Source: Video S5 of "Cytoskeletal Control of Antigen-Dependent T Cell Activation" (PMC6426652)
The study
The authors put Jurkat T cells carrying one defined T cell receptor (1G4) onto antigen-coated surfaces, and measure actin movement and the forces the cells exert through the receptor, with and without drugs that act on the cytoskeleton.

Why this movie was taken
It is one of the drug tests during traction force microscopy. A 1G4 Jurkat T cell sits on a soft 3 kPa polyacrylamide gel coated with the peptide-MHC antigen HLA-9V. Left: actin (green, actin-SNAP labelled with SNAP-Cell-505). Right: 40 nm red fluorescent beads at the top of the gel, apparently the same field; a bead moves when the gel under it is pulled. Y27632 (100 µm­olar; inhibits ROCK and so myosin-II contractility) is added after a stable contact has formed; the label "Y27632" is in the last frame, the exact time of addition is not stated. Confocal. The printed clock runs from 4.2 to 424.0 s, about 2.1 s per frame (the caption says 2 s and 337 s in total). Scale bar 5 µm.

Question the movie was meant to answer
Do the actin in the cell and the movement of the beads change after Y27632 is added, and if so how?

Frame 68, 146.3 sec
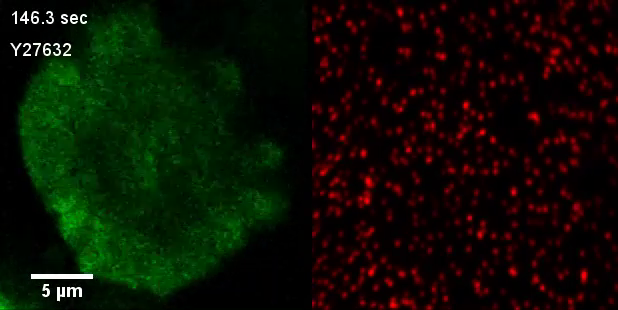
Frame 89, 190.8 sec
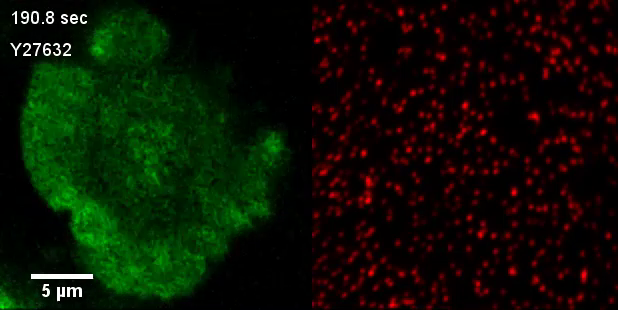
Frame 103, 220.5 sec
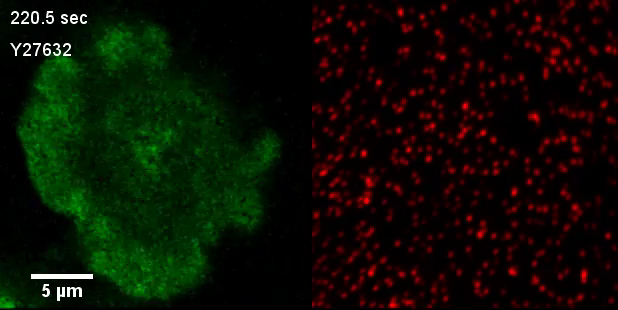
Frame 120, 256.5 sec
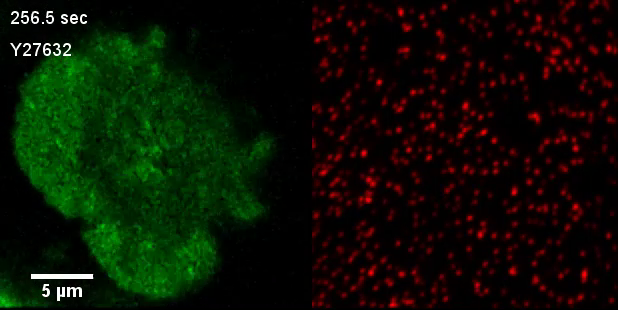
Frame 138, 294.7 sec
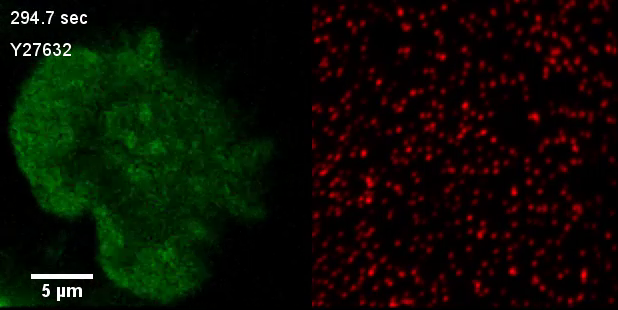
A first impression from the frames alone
Local pull-and-slip on the gel continues for minutes after the Y27632 label. Seen: after 146.3 s beads are still drawn inward and spring back one at a time (notes: 23 returns of at least 0.1 µm in about 275 s, against 18 in about 130 s before). The largest, almost 0.6 µm, comes about 100 s after the label. Rim actin still flows inward at about 0.05-0.06 µm/s. Established: Y27632 inhibits ROCK, so a mainly ROCK/myosin-driven load should relax. Inference: polymerisation-driven flow, or myosin activated by another kinase such as MLCK, can load receptor bonds. The event rate falls somewhat, but the contact also shrinks, so partial myosin dependence remains open.

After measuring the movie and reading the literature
T cell tugs persist after ROCK inhibitor
In the one cell of this movie, the edge keeps pulling small patches of gel inward and abruptly letting go for minutes after a drug meant to weaken myosin motors, which the source paper itself reports and plots for five cells.

Whether myosin was really off in this cell cannot be tested from the movie: there is no phospho-myosin readout, direct myosin inhibitor or vehicle control. What can be tested is whether the pulling continues, and it does, in the one cell supplied.

A T cell on soft antigen-coated gel drags small patches inward at its rim until the grip fails and the gel springs back. I measured local gel displacement against the time-median bead image; test displacements came back at about 90%. After the Y27632 label there are 14 outward snaps of at least 0.15 µm against 2 inward jumps; before it, 9 against 1. Outside the cell there are none in either window. Under the lower lobe a patch pulled to about 0.65 µm lets go at frames 93-94, and a neighbour lets go from 0.63 µm by frame 115, about 100 s after the label. The left rim still loads and fails up to frame 189.

Several measurements limit this. Corrected for shrinking contact, the rate is 1.19 per minute per 100 µm² before, 1.37 just after and 0.78 late; so few events cannot settle a modest fall. A cruder detector gives a fall to about 0.8 after area correction. Near 0.1 µm, inward jumps are half as common as outward snaps, so small events are partly noise. Actin flow speed could not be measured reliably.

The comparisons fit: drug-free mmc2 shows the same traces, and in the jasplakinolide movie outward snaps exceed inward ones before the drug (67 against 19) but not after it (15 against 15).

The likeliest reading is that lamellipodial actin flow loads the receptor bonds without needing ROCK. Polymerisation as motor is an inference. Other myosin-activating kinases remain open, edge changes begin before the label, and one large load did too.

None of this is new. The paper puts it in a section heading, plots it for five cells in Figure 2H and cites this movie. Two plotted traces seem to be the lower-lobe events seen here; by eye, the figure's axis would then run at about 1.26 s per frame, against 2.12 on the movie clock, and its displacements about 0.6 of mine. The before/after comparison is unaffected. Fibroblast lamellipodia agree; total traction in cytotoxic T cells falls with Y27632, so the result concerns local slip events in this cell, not total force.

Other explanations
1. Residual myosin II activated by another kinase (e.g. MLCK), or incomplete drug action. About 20%, not excluded. For: fewer late snaps (5 in frames 141-199 against 9 in 83-140); total traction falls with Y27632 in cytotoxic T cells. Against: the two largest releases follow the label. Untested: no myosin readout.
2. Passive release or shape change as the contact retracts. About 8% as main cause; some right-flank releases (frames 80, 97-100) fit. Against: repeated reloading at the same spots under lobe and left rim that stay attached.
3. Tracking, focus or video artefact. About 2% for the large events: visible in raw kymographs, absent outside the cell, directional. It does explain many events near 0.1 µm (inward jumps are 31 against 61 outward snaps at that threshold in the three windows) and those in frames 61-67.

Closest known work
Nearest: PMC6426652 (source, opened): same movie, same finding, same explanation; nothing of the main claim is left as new.
PMC5299216 (opened at relevant passages): fibroblast lamellipodium; bead retrograde speed falls strongly with jasplakinolide, about 27% with Y-27632 and about 11% (not significant) with blebbistatin. Same logic; different cell, bead bound to the cell rather than gel load-fail.
PMC8966475 (opened at relevant passages): 100 µM Y27632 reduces traction by mouse cytotoxic T cells on anti-CD3; points the other way, but primary cells and total force over 15 min.
PMC4779853 (review, opened): flow driven mainly by polymerisation plus myosin contraction.
PMC11090405 (abstract only): fibroblast traction without myosin contractility.
PMC3290643 (Yi 2012): could not be opened.

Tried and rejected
Single-bead nearest-neighbour tracking: forward and time-reversed counts almost equal (66 v 60), dominated by link errors. Drop-over-three-frames detector: nearly symmetric under time reversal; used only to list sites. Single-frame outward/inward asymmetry was adopted. Actin flow: patch correlation often locked at zero lag; left rim at lag 4 gave 0.055 before and 0.002-0.025 µm/s after, at lag 6 0.037 and 0.018-0.028, which would suggest slowing if trusted, but the second left site gave 0 before and 0.025-0.028 after. A kymograph shear method failed its synthetic test. The first reader's 0.05-0.06 µm/s is not verified; inward streaks are visible after the label.

